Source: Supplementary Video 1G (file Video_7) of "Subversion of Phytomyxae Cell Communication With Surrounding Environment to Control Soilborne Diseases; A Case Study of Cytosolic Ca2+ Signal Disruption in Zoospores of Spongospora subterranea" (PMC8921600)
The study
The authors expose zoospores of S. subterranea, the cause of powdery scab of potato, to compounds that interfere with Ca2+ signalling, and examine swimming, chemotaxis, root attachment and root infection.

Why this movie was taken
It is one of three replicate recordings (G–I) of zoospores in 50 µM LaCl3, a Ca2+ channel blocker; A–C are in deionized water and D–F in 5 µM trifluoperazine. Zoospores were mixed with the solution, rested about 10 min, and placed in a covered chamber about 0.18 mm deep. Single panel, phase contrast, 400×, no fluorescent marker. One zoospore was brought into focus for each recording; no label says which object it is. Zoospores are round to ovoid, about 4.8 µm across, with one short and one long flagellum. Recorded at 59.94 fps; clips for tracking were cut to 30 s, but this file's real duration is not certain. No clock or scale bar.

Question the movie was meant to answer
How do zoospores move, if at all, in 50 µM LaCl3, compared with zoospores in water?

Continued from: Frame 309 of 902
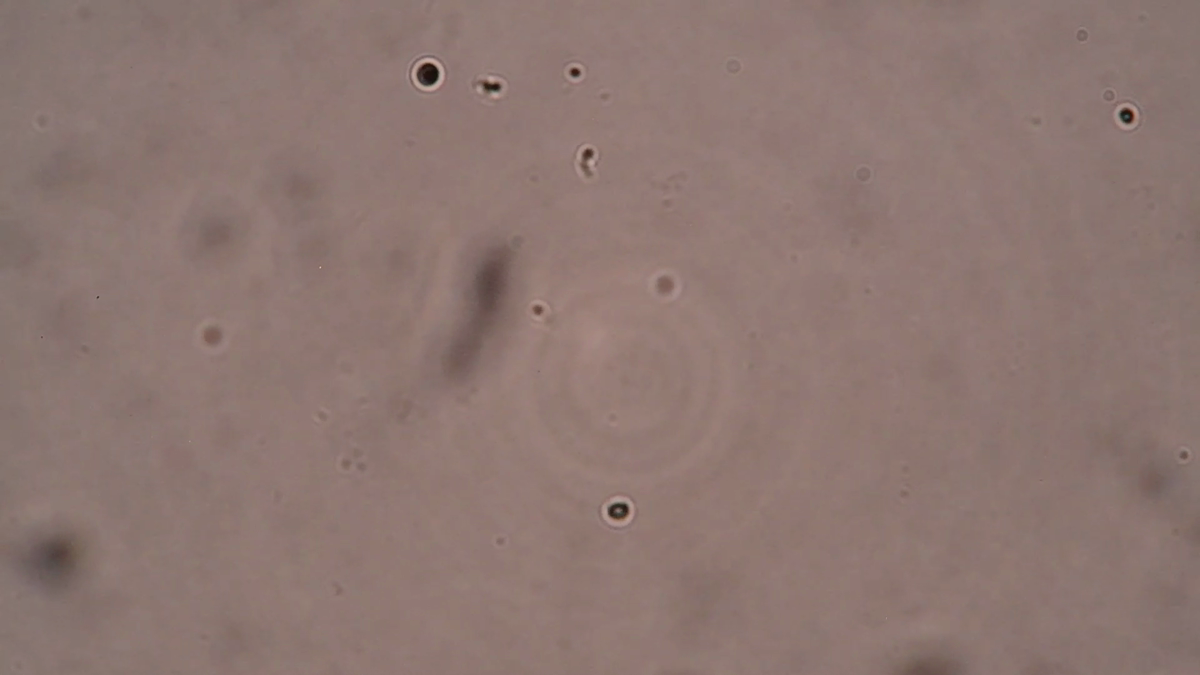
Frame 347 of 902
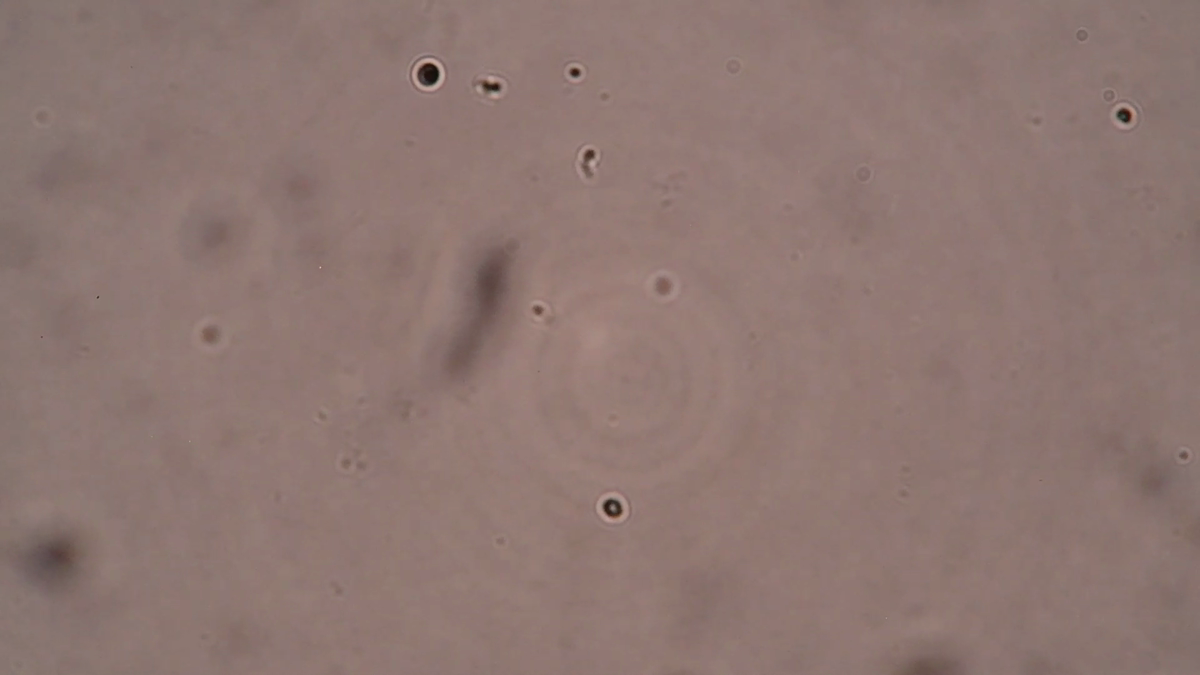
The zoospore finishes its drive and then slips back. Its long axis first swings on by about 160 degrees in 0.2–0.5 s, carrying the centre to 0.4 of a diameter from its start. Then, over the next 0.4–0.7 s, it turns slowly the other way by about 60 degrees along the same arc, and at the very end starts forward again. That forward spell closes more than two turns made since the last back-swing.

Both movements exceed thermal rotation, about 5–9 degrees, so the cell is not simply resting. The fast forward turn is probably flagellar. The slower return again suggests elastic recoil when drive weakens, or a weak reversed torque, and disturbed Ca2+ control in LaCl3 could make the drive lapse, as could a normal pause. A few other bodies shift slightly, but too little to explain the swings.

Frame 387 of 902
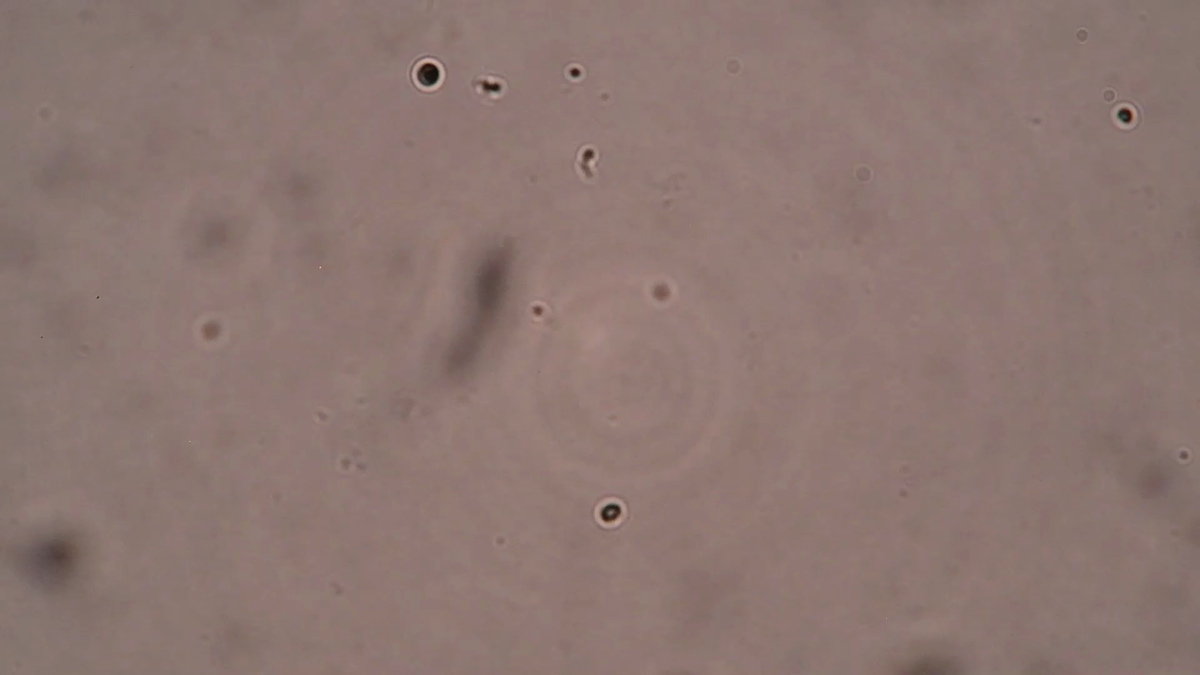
The zoospore now truly rocks: its long axis swings forward by about 60 degrees, back by the same amount and forward again, in 0.7–1.3 s altogether. This differs from its earlier circuits, which kept going round one way. Thermal rotation would give only a few degrees in each phase, so unseen flagella are probably still supplying torque, at least on the forward strokes.

Its centre moves little until the last stroke carries it about a quarter of a diameter from its start. A round, slightly defocused neighbour drifts a similar distance the same way, so that displacement alone is no evidence of swimming; the tilting is. Forward strokes that start but fail to complete a circuit fit a weakened or intermittent beat in LaCl3, with recoil against an attachment turning the cell back. Poor coordination of the two flagella remains possible.

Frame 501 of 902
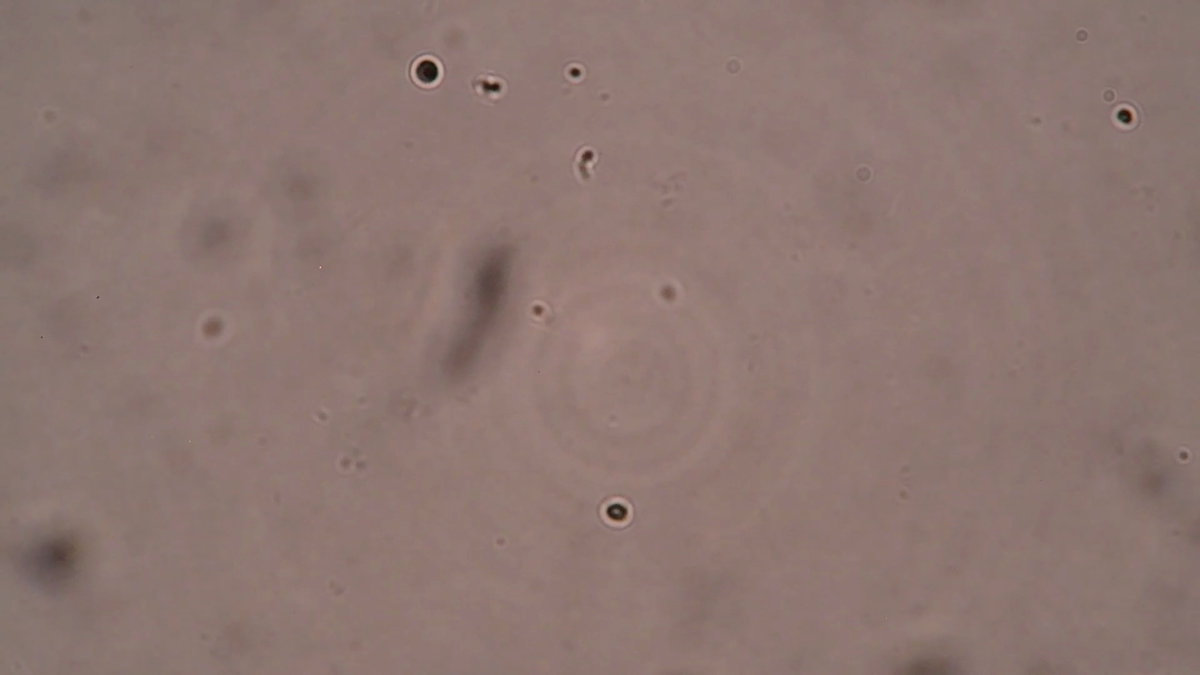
The zoospore breaks out of its rocking and makes about two and a half turns in succession, all anticlockwise as viewed, before stalling. After a small slip back, its long axis advances roughly 900 degrees in 1.6–3.1 s, with one short stop when the oval stands upright. Its centre goes round the same small circle once per turn, so it stays as confined as before. In the last 0.2–0.4 s the cell halts almost horizontal and eases back slightly.

The seeming excursions and returns are the far and near sides of these circuits. Many turns about one spot show that unseen flagella can sustain torque in LaCl3. The circle has not wandered since the start, which a freely swimming cell would not manage against diffusion, so a close attachment is the likelier reason for confinement. Repeated turning one way would twist up a stiff tether, so the contact probably swivels or slips. Confinement alone therefore cannot be credited to blocked Ca2+ entry.

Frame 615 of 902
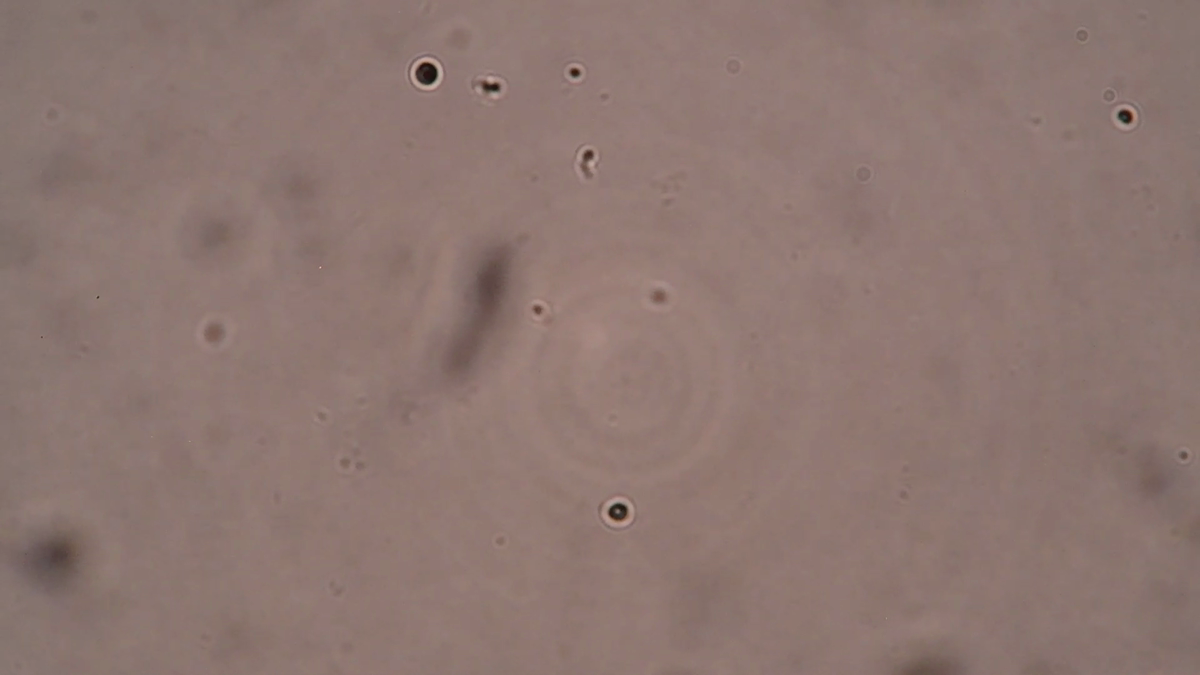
The zoospore makes one forward swing, then loses its drive and drifts slowly backward. Its long axis tips back a little, turns forward by about 175 degrees to just past upright in 0.4–0.7 s, and carries the centre 0.4 of a diameter from its start. It then turns back by about 115 degrees over 1.1–2.2 s along the same arc, and at the end hardly moves. The outline becomes rounder, probably because the long axis tilts partly toward the viewer.

The slow return is steadier than thermal rotation, about 10–13 degrees, would give. It fits elastic recoil against an attachment, or a weak reversed torque, after the forward beat in LaCl3 has faded. The slightly defocused round neighbour drifts nearly half a zoospore diameter and the zoospore does not follow; that fits a restrained cell, though the neighbour lies at another depth. Brief beating that cancels out cannot be excluded in the closing quiet.

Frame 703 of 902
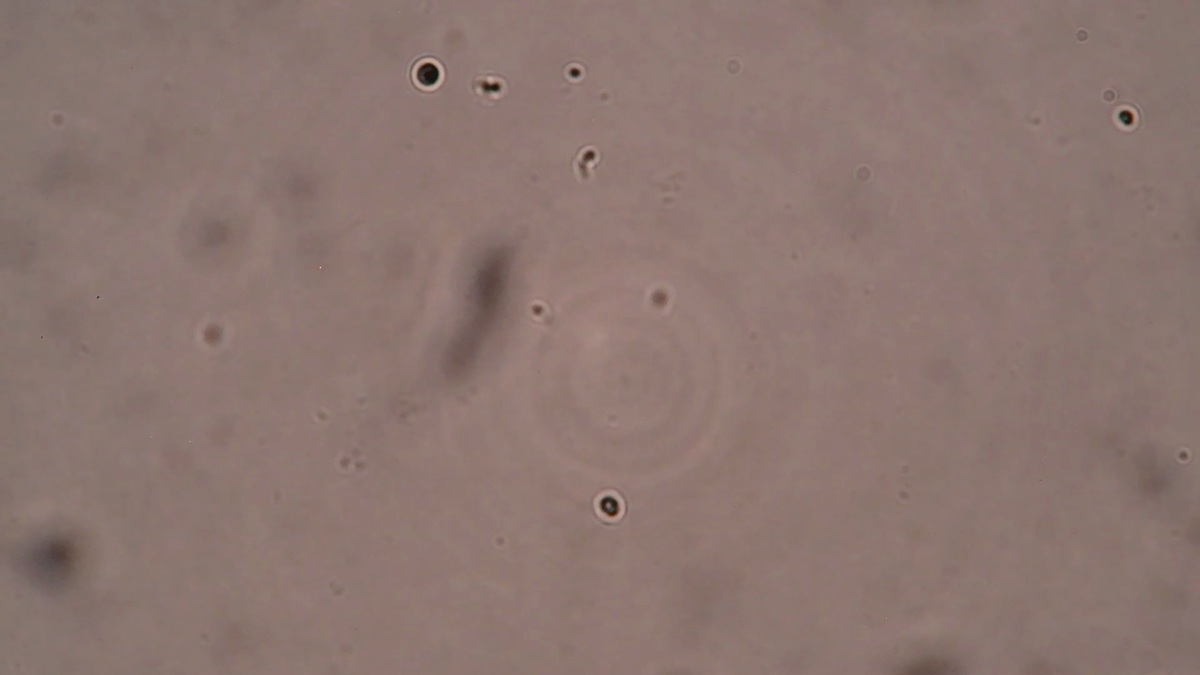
The zoospore comes out of its lull and resumes wheeling, so the quiet was a pause and not loss of motility. For about the first 0.4–0.9 s it stays almost in place. Its long axis then goes round anticlockwise by about 520 degrees, nearly one and a half turns, in 0.9–1.9 s, and halts briefly at an oblique tilt. The centre circles with it, up to half a diameter from its start, on a slightly wider ring than before. The neighbours hardly move.

The cell passes the same places with the same tilts on successive rounds because body and path are locked together. A torque of the same handedness as before the lull means the motors can restart in LaCl3 without changing their bias. The pivot is also where it was before the pause, which favours a lasting attachment over a free tight circle. Sustained propulsion is still missing.

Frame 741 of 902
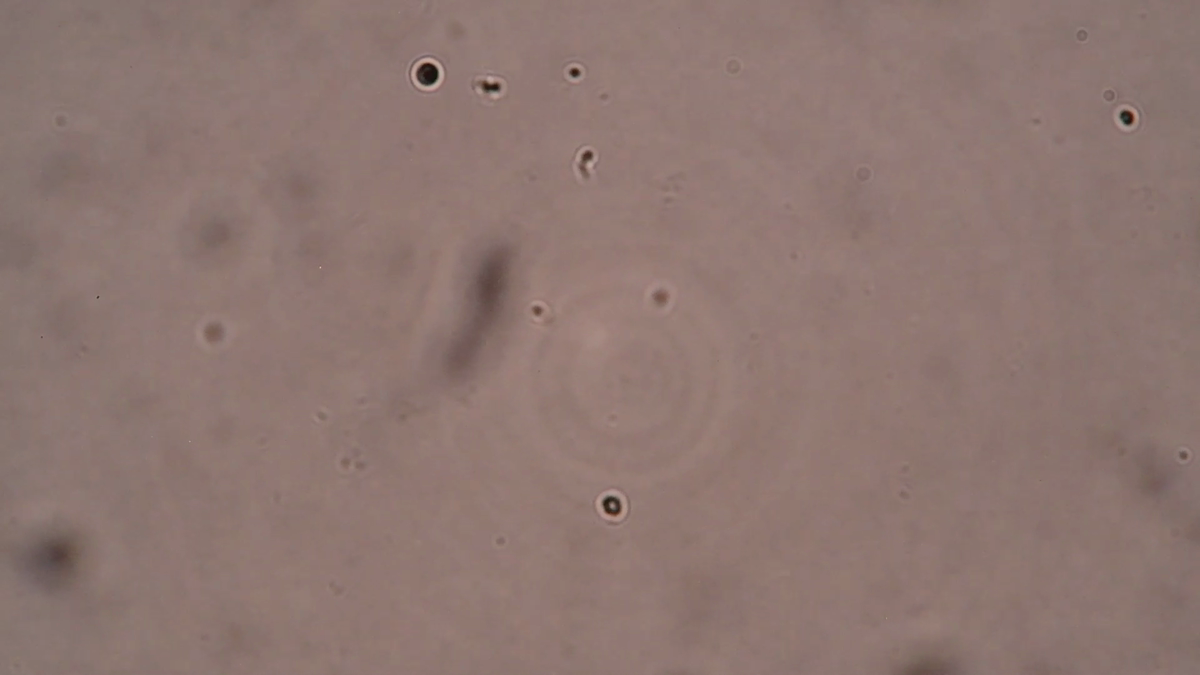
The zoospore makes one whole circuit here, its body turning exactly once as its centre goes once round. After a slow start its long axis sweeps through 360 degrees in the usual sense within 0.63–1.3 s, speeding up as it goes. The centre swings out to just over half a diameter from its start and comes back to within about a tenth, while the neighbours stay put. Unseen flagella therefore probably push almost continuously for this time.

One body turn per loop, with the same end outward throughout, is what a cell pivoting about a close contact would show. A lopsided beat driving a free cell in a tight circle would also rotate it once per loop in LaCl3. The unmoving centre of the circle over many loops favours the contact, although none is resolved.

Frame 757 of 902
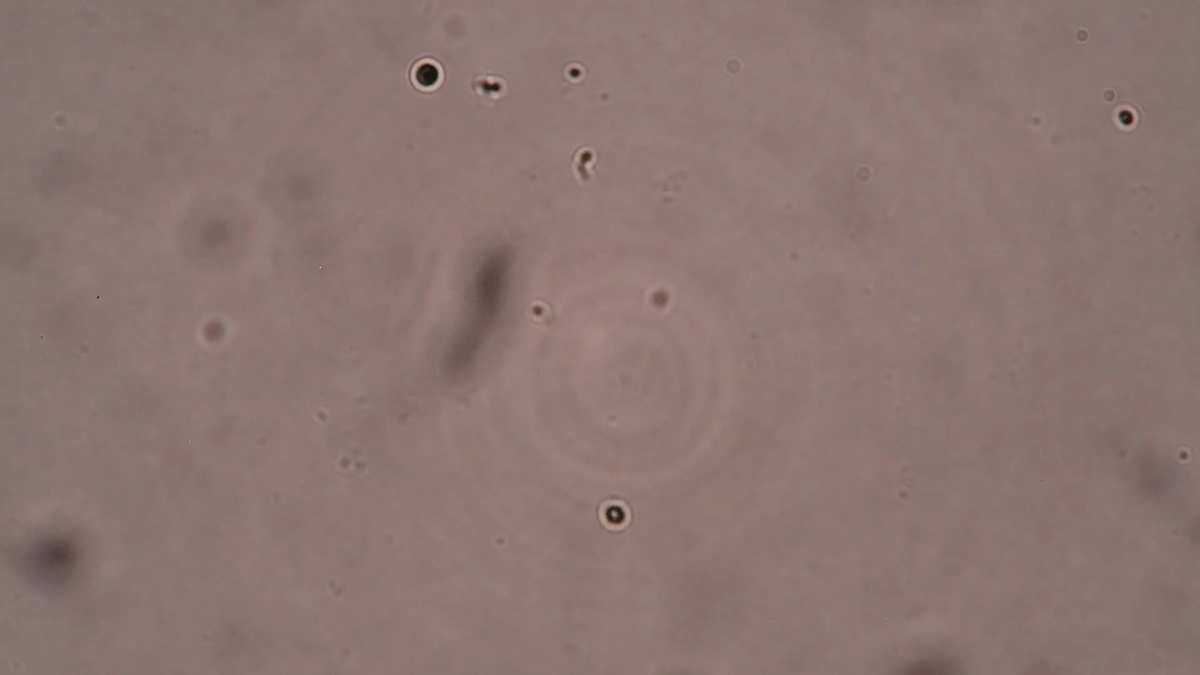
The zoospore goes straight on into its next circuit at full speed, so one steady, off-axis drive is acting. In 0.27–0.53 s its long axis turns about 200 degrees further in the usual sense, and its centre follows a hooked arc of matching length. It ends nearly half a diameter, about 2 µm, from its start, on the far side of its circle, against some 0.3–0.4 µm for diffusion, while its neighbours stay put.

Such coupling suits unequal flagella pushing lopsidedly in LaCl3, or a body swinging about a very close anchor, better than random jerks. There is no slowing between the last circuit and this one, so the beat is strong and regular for at least this long. It does not show that blocked Ca2+ entry is responsible.

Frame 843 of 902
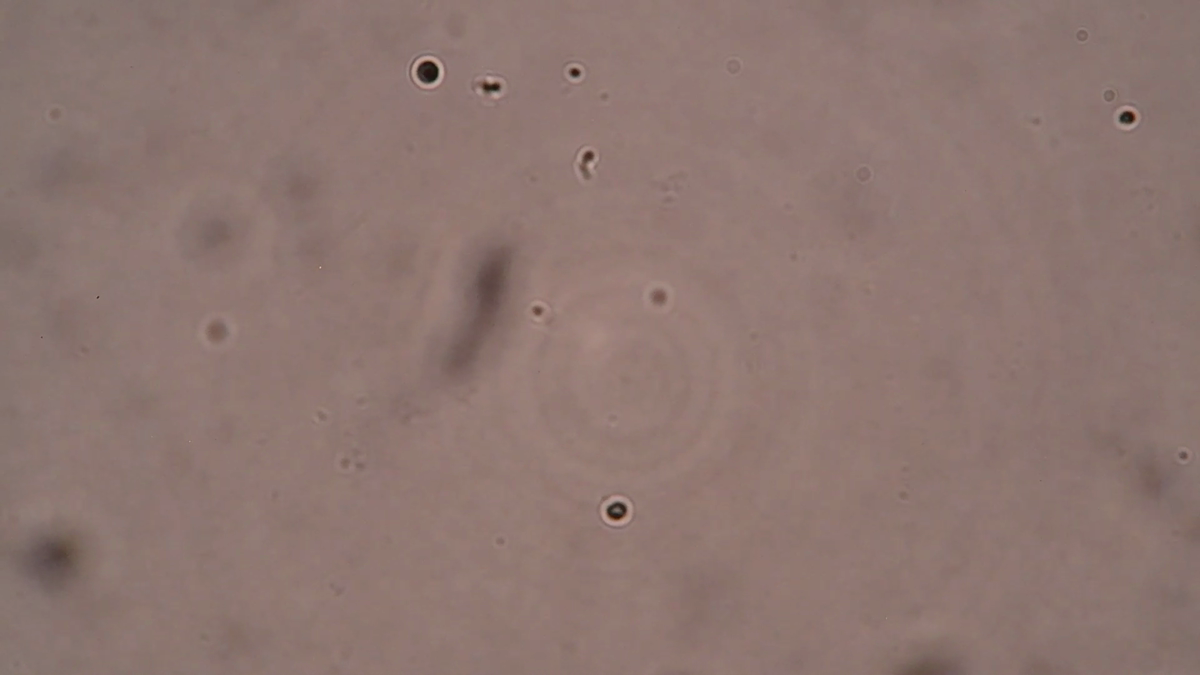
The zoospore makes a last long run of turning and then winds down. Its long axis advances by about 435 degrees, well over a full turn, fast at first and then more and more slowly, until it stalls after 1.2–2.5 s. In the final 0.2–0.4 s it eases back by about 30 degrees. Its centre goes round once with the body, up to 0.4 of a diameter from its start, and settles about a fifth of a diameter away.

This closes a spell of four turns since the last lull, all with the same handedness. The gradual slowing suggests that flagellar drive in LaCl3 fades before it stops, and the slight return again looks like recoil or weak reversed torque. Several neighbours creep by about a tenth of a diameter, so part of the small net shift may be passive.

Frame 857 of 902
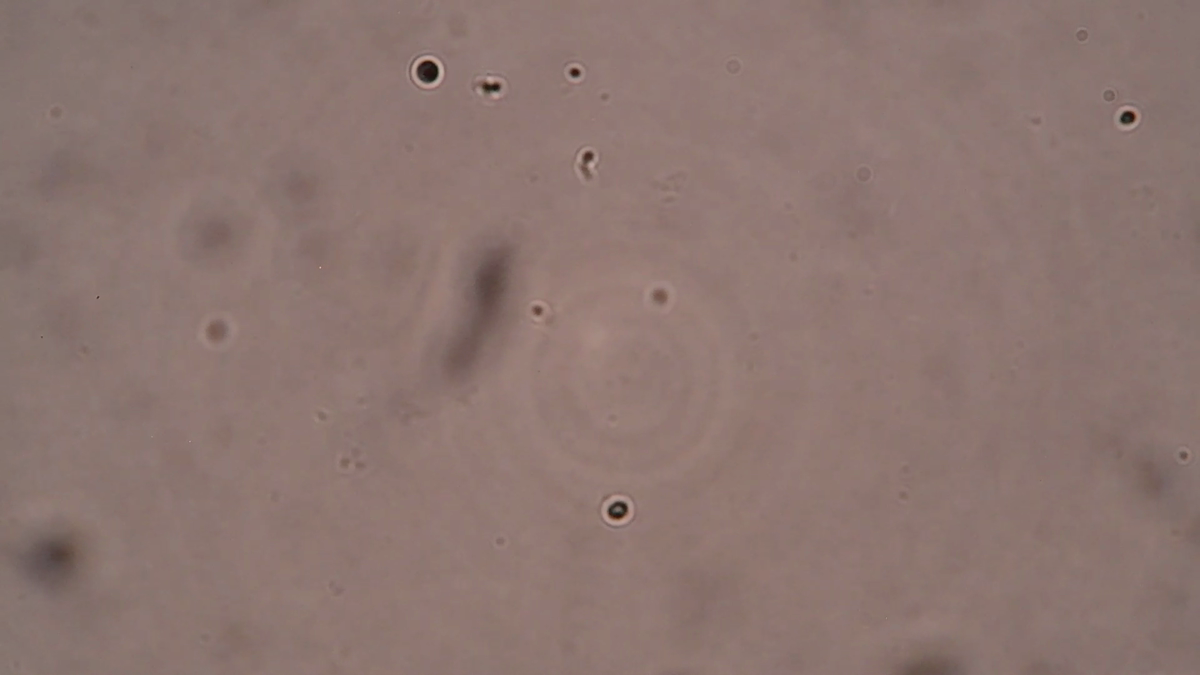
The zoospore stays in the lull that ended its last run of turning, and this is one of its quietest spells in LaCl3. Over 0.23–0.47 s its centre shifts by less than a tenth of a diameter, within the roughly 0.3–0.4 µm that diffusion alone would give. The oval keeps a broadly oblique tilt, turning by only about 10–20 degrees. The neighbours also stay essentially in place.

The flagella are therefore probably delivering little net force here. Dynein may be idling between bouts, as an intermittent beat would allow, or the flagella may be beating in a way that cancels out, since they remain unresolved. The earlier long lull ended in renewed turning, so this one does not show that motility has been lost or that blocked Ca2+ entry has stopped the beat.

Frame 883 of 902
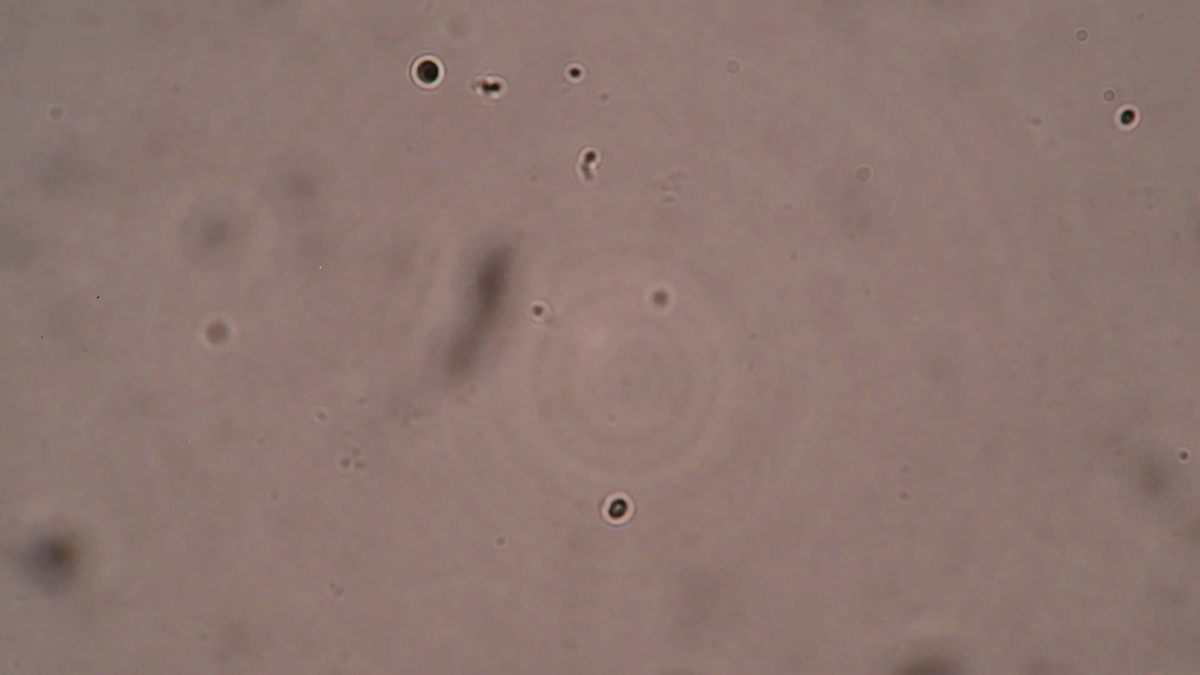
The zoospore remains in its lull but is not quite still: its long axis tips back by nearly 40 degrees, then forward by about 60, ending some 20–25 degrees steeper than it began. Its centre moves by no more than about 0.15 of a diameter and returns. This takes 0.43–0.87 s, in which thermal rotation would typically be 6–8 degrees for a free cell.

Weak flagellar torque therefore probably persists or is returning, though some of the apparent tilt may be roll in depth. The small back-and-forth happens along the usual arc, as for a cell held at its pivot. The lull has lasted about 0.9–1.7 s, so drive in LaCl3 is at a low point. That could be a pause in an intermittent beat or nearly balanced forces from the two unseen flagella; it does not demonstrate arrest.

